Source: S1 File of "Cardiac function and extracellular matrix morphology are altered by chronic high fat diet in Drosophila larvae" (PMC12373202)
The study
The authors rear Drosophila larvae from hatching on regular food, food supplemented with 10-40% coconut oil (high fat), or 1 M sucrose food. They then examine body condition, the extracellular matrix around the heart, and heart function.

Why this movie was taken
It is the control example for the live heart imaging. It shows a yw (y1 w1118) female, late third instar, on the control diet. The intact living larva was stuck to a slide dorsal side up and filmed by optical coherence tomography (OCT) at the widest point of the heart chamber, giving a cross-section of the body with the heart tube in it. There is no fluorescent label; the grey level is the OCT signal. Single panel, 400 frames at 20 frames per second, about 20 s. The acquired field was 1.03 mm wide and 1.2 mm deep, but the file may be cropped or resized, and no scale bar or clock is visible in the first and last frames. In the paper, lumen area is measured at diastole and systole.

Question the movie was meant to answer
How do the size and shape of the heart, seen in cross-section, change over time in a larva on the control diet?

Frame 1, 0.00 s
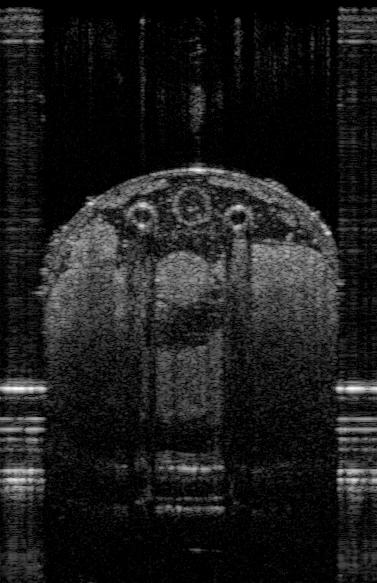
The larva's heart is a muscular tube at the dorsal midline, seen here in cross-section as an oval ring beneath the cuticle and body-wall muscle. On either side lies a dorsal tracheal trunk, with a bright wall around a dark, air-filled lumen. The bulky scattering tissue farther down and to the sides is probably fat body, and the rounded midline mass may be gut or more fat.

The heart's wall is a single layer of contractile cardiomyocytes. From other work, their myogenic contraction squeezes hemolymph forward into the open body cavity. In relaxation, the wall's elasticity, its extracellular matrix and, in the larva, suspension from the epidermis and alary muscles reopen the tube, and hemolymph enters through the ostia. Larvae that lose their alary muscles have a collapsed heart lumen [PMC10822924]. High-fat or high-sugar feeding could alter the matrix or the muscle, so this control supplies the normal diastolic and systolic lumen areas for comparison.

At this moment the heart is probably contracted, at or near end-systole: a thick ring encloses a small lumen, slightly taller than broad, and a wide band of dark, probably hemolymph-filled space separates it from the midline mass. One frame cannot show which way the wall is moving. The small echoes inside the lumen could be hemocytes, or ostial or valve tissue crossing the plane; whether they move with the beat should help separate these.

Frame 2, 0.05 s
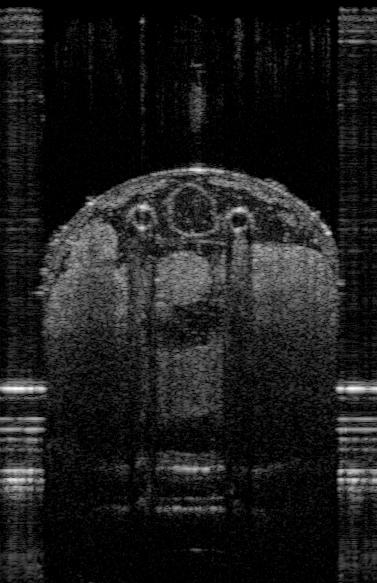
The heart is filling: in one 50 ms frame its cross-section grows both wider and taller, and its area doubles. Such a large step from a small, thick ring fits a heart leaving end-systole, with the cardiomyocytes relaxing together around the whole circumference.

The side walls spread and the ventral wall descends, moving about four times as far as the dorsal wall, which fits a tube held close to the dorsal epidermis and freer to expand into the body cavity. Elastic recoil of the matrix and suspending tissue probably drives this opening, drawing hemolymph in through ostia that cannot be identified here.

A thin strand now stands out beneath the heart, reaching toward one trachea; it could be alary muscle or matrix pulled taut, or tissue shifted into the plane. The central cluster of lumen echoes has dispersed, so it changes with filling, but hemocytes and valve tissue both remain possible.

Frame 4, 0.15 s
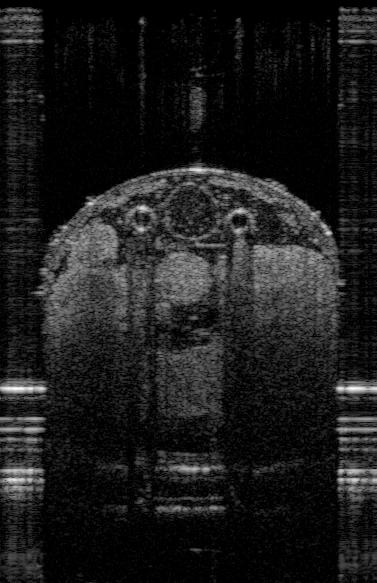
The heart completes most of its filling and approaches full diastole. Its cross-section enlarges mainly in the first 50 ms, largely by the ventral wall moving toward the midline mass, and ends about two and a half times its area at 0.00 s. Over the last 50 ms the lumen stays wide with little net change, perhaps slightly shorter vertically. This slowing is expected as elastic recoil is spent and the stretched matrix and cardiomyocytes resist further expansion. The wall looks thin and fainter, so a small area change here is uncertain.

Several discrete bright echoes appear across the lumen at 0.10 s and are largely gone one frame later. This favours hemocytes or other particles carried through the plane by inflowing hemolymph over fixed valve tissue, though speckle could account for some.

The strand beneath the heart persists and lies close to the ventral wall. The filling heart also displaces its neighbours: since 0.00 s both tracheal trunks have descended, by about a fifth of the ventral wall's travel, and have spread slightly apart. The cuticle and the midline mass hold nearly still, so the expansion is the heart's own and not a whole-body shift. Pressure from displaced hemolymph or a pull through shared suspension could move the tracheae; whether the strand is alary muscle remains open.

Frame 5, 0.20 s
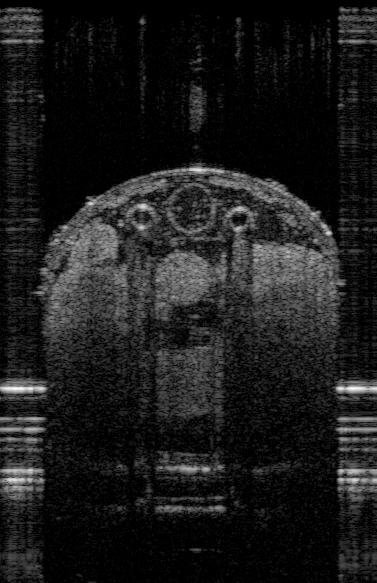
The heart has begun to contract, so its widest state in this beat was around 0.10-0.15 s. In one frame the cross-section loses nearly a third of its area, drawing in by about 15% in both width and height, and its ring becomes clearer and a little thicker. This is what circumferential shortening of the cardiomyocytes would produce, with calcium-triggered myofibril contraction the probable cause. The clearer wall echo also makes its boundary easier to see, so the thickening is less certain than the inward movement.

The ventral wall rises toward the epidermis while the dorsal wall hardly moves, reversing the pattern of filling. The strand beneath the heart and both tracheae rise with the ventral wall, and a dark gap, probably hemolymph, widens above the nearly stationary midline mass. This shared motion suggests that the strand is coupled to the heart, as alary muscle or pericardial matrix would be, though hemolymph displacement could also carry it.

Echoes reappear in the lumen; their intermittency still fits passing hemocytes, but speckle or valve tissue remains possible.

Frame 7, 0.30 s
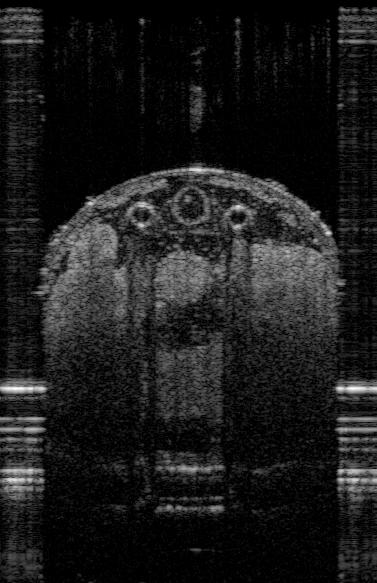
The cardiomyocytes continue into systole, and the heart loses close to half its remaining area. Most of the fall comes in the first 50 ms, when width and height shrink together; over the next 50 ms both shrink again by about half as much, as the side walls draw in and the ventral wall rises. The heart is therefore slowing toward end-systole, but whether it has reached its minimum is not yet clear. The wall is about a quarter thicker than at 0.15 s around a much smaller lumen, the direction expected when circumferential myofibrils shorten and the cells keep their volume. The wall is so thin at this resolution that the true change could be larger.

The dorsal wall descends only a few per cent of the heart's height, so the tube closes toward its epidermal anchorage. The strand beneath rises less than the ventral wall, and the gap between them widens, suggesting compliant rather than rigid coupling.

A single bright echo now sits in the dorsal lumen, and small echoes appear in the space above the midline mass; both could be hemocytes in hemolymph. Ejection itself, along the tube, cannot be seen in this plane.

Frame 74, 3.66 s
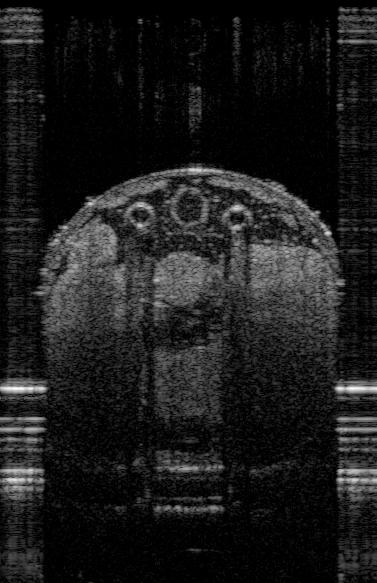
The heart has kept a steady working state over about 3.4 s. Its beat lasts 0.30 s, or 3.3 per second, and 11 beats have passed without a pause or a dropped contraction. It is again near end-systole, with a narrow oval lumen and thick wall much as before, so it was already close to its minimum at 0.30 s. Each beat takes the cross-section through more than a two-and-a-half-fold range of area, and neither extreme has clearly drifted.

Each beat is asymmetric: the heart opens in roughly 100-120 ms, with most of the gain inside one 50 ms frame, and takes 150-200 ms to close. Rapid opening probably reflects elastic recoil of the matrix and suspending tissue once calcium falls, while slower closing fits progressive myofibril shortening against hemolymph.

The strand beneath still descends with filling and rises with contraction, moving somewhat less than the ventral wall, and both tracheae swing the same way by a smaller amount. This repeatability makes the strand a persistent, compliantly coupled structure, either alary muscle or pericardial matrix. In other work on these larvae, alary muscles run internal to the dorsal tracheae, loop around tracheal branches and join the matrix around the heart [PMC10822924], an arrangement that suits both the strand's position and the shared motion. The dorsal lumen echo is gone, and others come and go within a beat, again favouring hemocytes over fixed valve tissue.

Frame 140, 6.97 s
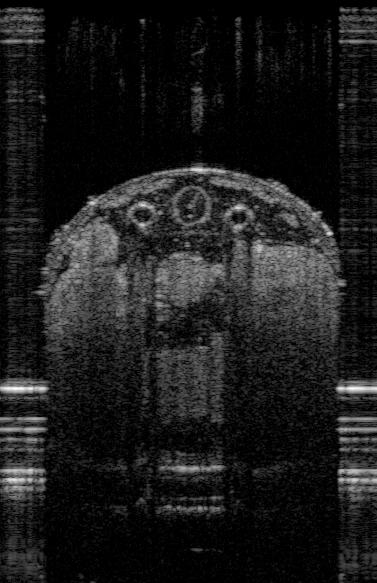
The heart keeps the same rhythm and stroke after 11 more beats. It is back near end-systole, with a small oval lumen and thick wall closely matching 3.66 s, and its beat still takes about 0.30 s. The cardiomyocytes therefore shorten and recover reproducibly, with no visible sign of fatigue, dilation or a skipped beat. With about six frames per beat, small differences at end-systole may only reflect sampling phase.

At full opening the ventral wall comes down almost onto the strand, which then lies flat and sharp between the heart and one trachea. As the heart contracts, the strand rises, dims and bows slightly toward the heart, leaving a wider gap. The bowing is more like a band lifted at its middle by the shrinking heart than one that simply slackens. In blowfly larvae, systole was reported to stretch the elastic fibres that continue the alary muscles [PMC10822924], but a change in angle to the OCT beam could also dim it, and alary muscle and pericardial matrix both remain possible.

A cluster of echoes now fills mid-lumen, absent at the previous end-systole 0.30 s earlier. Its irregular return at the same phase further favours hemocytes over a fixed valve. The midline mass shows a clearer side lobe than at 3.66 s, possibly gut movement, without altering the heart's position.

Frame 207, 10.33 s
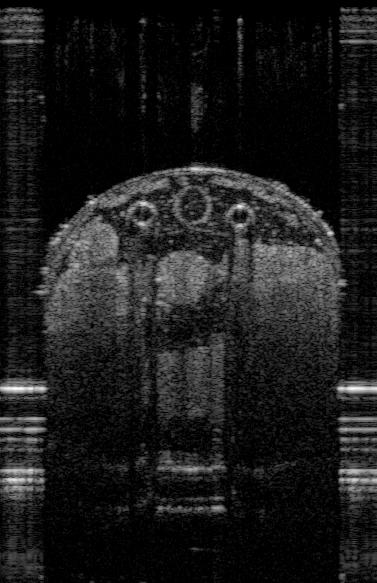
The heart holds the same rhythm and stroke after about 11 further beats. It returns to a small oval lumen and thick wall much like 6.97 s, so the cardiomyocytes still relax and shorten reproducibly ten seconds into the recording, with no visible dilation or fatigue.

This beat samples the opening partway. The lumen begins to widen, expands most over the next 50 ms, stays wide for about another frame, then closes over roughly 150 ms. The slow start probably reflects sampling phase, so fast filling and slower contraction still hold.

The mid-lumen echo cluster is gone at the same phase, which again fits hemocytes passing through better than a fixed valve. The strand again meets the ventral wall at full opening.

The midline mass has become rounder and lost most of its side lobe, and it stays so throughout the beat. This slower change, independent of the heart, could be gut movement or tissue shifting through the plane.

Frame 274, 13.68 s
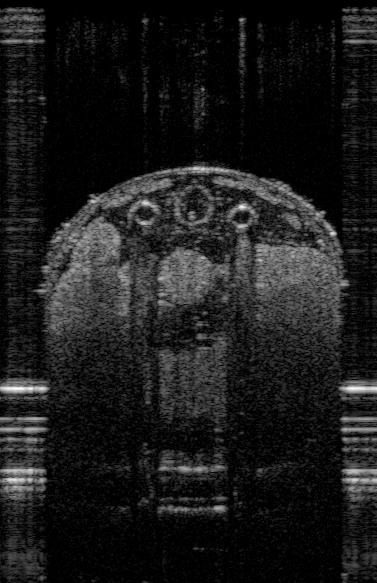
The heart keeps its rhythm and stroke after another 11 beats. It ends this one as a small, thick-walled oval like that at 10.33 s, and its fullest opening again reaches close to the strand beneath. Neither phase shows clear drift, so the cardiomyocytes and their elastic supports are still giving a stable working range for the control measurements.

Many small echoes fill the lumen at peak opening, and one bright echo remains near its ventral side at end-systole. Similar echoes appear outside the heart: one sits briefly between heart and midline mass at end-systole, just before filling, and several then appear in the dark space below that mass and persist or change through contraction. Hemocytes carried by hemolymph would explain both sets, since the circulation is open, but tissue shifting through the plane could explain the deeper ones. Their path to or from the heart cannot be followed here.

The midline mass stays rounded, showing no further shape change tied to the beat. In the last half-second the mass and both tracheae have started to slide slowly sideways together, by much less than a tracheal width. This outlasts single beats, so it is probably the start of a body-wall movement and not cardiac motion.

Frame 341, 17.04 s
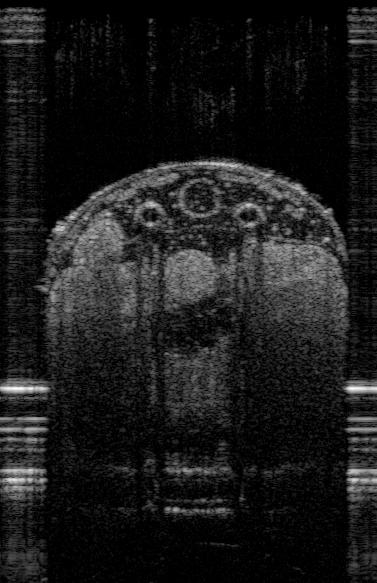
The heart keeps its roughly 0.30 s beat and fast-fill, slower-squeeze pattern through 11 more cycles, while the larva's body moves around it. Over about two seconds from 13.2 s the tracheae, the midline mass and the heart slide sideways together, and the dorsal body wall rises, first and farthest on one flank. The heart rises with the cuticle relative to the tracheae, which move mainly sideways. A slow body-wall contraction or roll could explain this, possibly bringing a neighbouring plane into view; because it builds over many beats, it is not cardiac motion.

Since about 15.5 s the heart has been nearly circular at every end-systole, where before it was an upright oval. Its end-systolic area is little changed, so the cardiomyocytes have not clearly weakened; the new shape more likely reflects altered suspension or plane. The tracheae still swing with each beat, now more widely than before the shift, which also points to changed mechanical support or plane.

At full opening and as the heart begins to close, the strand spans much of the width between the tracheae, as it also did in earlier contractions. This favours a transverse suspensory sheet or band, though alary muscle and matrix remain unresolved. Small echoes gather above the midline mass as the ventral wall rises, fitting hemocytes carried by displaced hemolymph.

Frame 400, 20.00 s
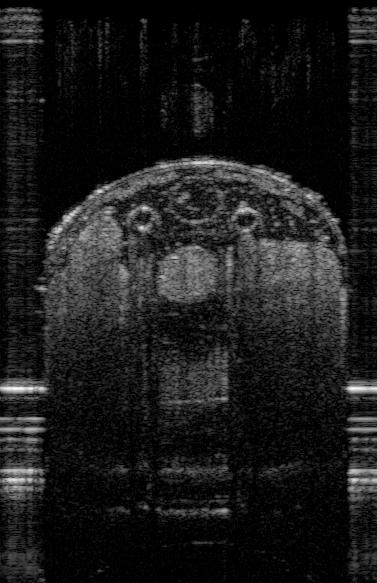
The heart ends the recording still beating every 0.30 s, and it is now early in contraction. Its larger lumen than at 17.04 s, which was end-systole, is therefore a difference of phase, not dilation. In this last beat it closes to a small, thick-walled, nearly circular profile by 19.80 s, as round as at 17.04 s and no larger. The rounder systolic shape has therefore persisted without a loss of closure, which argues against weakening cardiomyocytes. The heart then opens partway, expands most over the next 50 ms, stays wide for another frame and begins to shorten as the ventral wall rises.

The strand beneath sharpens at the first sign of filling, while a gap still separates it from the ventral wall. Direct pressing by the heart therefore cannot fully explain its sharpening; tension through lateral attachments or movement into the plane may contribute. A short process also leaves the dorsolateral side of the heart toward neighbouring tissue. Fainter ones sit on both flanks in earlier beats, so it is probably a lasting attachment, perhaps suspensory matrix or alary muscle, or else an adjoining pericardial cell.

The body shifts again in the last second: the tracheae slide partway back and move farther apart, and the dorsal surface and midline mass have continued to rise. The mass is broader and deeper tissue looks different throughout the beat, probably from further gut movement or plane shift.

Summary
The larval heart is a cardiomyocyte tube held near the dorsal epidermis and surrounded by hemolymph. Muscle shortening closes it. Matrix and suspensory tissue probably recoil to reopen it. The movie opens near end-systole (0.00 s); the heart fills to a peak near 0.10-0.15 s, is contracting by 0.20 s and is near end-systole by 0.30 s. The ventral wall moves most, and the wall looks modestly thicker as the lumen shrinks. Followed frame by frame, the heart beats about 3.3 times per second (0.30 s per beat) for all 20 s, roughly 65 beats, with no pause or dropped contraction. Both tracheae swing with every beat, by about a fifth of the ventral wall's travel, while the cuticle stays still. From about 13.2 s the tissues slide sideways and the dorsal body wall rises over several seconds; a second shift follows after 19 s. The trachea leaves the kymograph line during this movement, so its lost trace there is not arrest: the heart and tracheae keep the same rhythm throughout.

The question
The movie answers this well for one larva. The heart alternates between a small, thick-walled upright oval (0.00, 3.66, 13.68 s) and a large, thin-walled profile (near its widest at 0.15 s). Before the body shift the cross-section, measured to the wall, grows about 2.7-fold and then loses about 63% of its area. Opening takes about 120 ms, most of the gain coming within 50 ms; closing takes about 150-200 ms. Neither extreme drifts clearly before the shift. Afterwards the heart is nearly circular at end-systole, and the area ratio falls to about 2.35; changed suspension or imaging plane is likelier than weaker muscle, because the rate is unchanged and the end-systolic area rises only slightly. With six frames per beat, single extremes can be missed, and the diastolic wall is faint. One control larva cannot show a diet effect, and one plane cannot measure output.

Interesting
1. The heart may be mechanically linked to its neighbours. The strand beneath spans much of the space between the tracheae, lies flat in diastole and rises, bowed slightly toward the heart, in systole. Both tracheae move in time with it. Larval alary muscles run internal to the dorsal tracheae, loop around tracheal branches and join the heart's matrix [PMC10822924], so they are a good candidate, but pericardial matrix, or hemolymph displacement moving the tracheae, could explain it too. The shared motion is certain; the linkage is not. Labelling muscle and matrix, then cutting attachments during imaging, would test it.

2. Filling is faster than closing. Stored elastic energy may drive reopening, so a stiffer or weaker matrix could alter filling before it alters rate. The asymmetry recurs across the beats and is fairly certain; its cause is a guess. Faster OCT with calcium imaging and matrix knockdown would help.

3. Echoes appear irregularly in the lumen. They do not return at a fixed place or phase, which argues against a fixed valve; the larval valve is a single pair of cells where the heart chamber meets the aorta [PMC11925464], whereas this plane was set at the widest part of the chamber. Similar echoes appear outside the heart. They may be circulating hemocytes; speckle or plane shift remain possible, so confidence is moderate. Fluorescent hemocytes, or OCT after hemocyte ablation, would distinguish these.

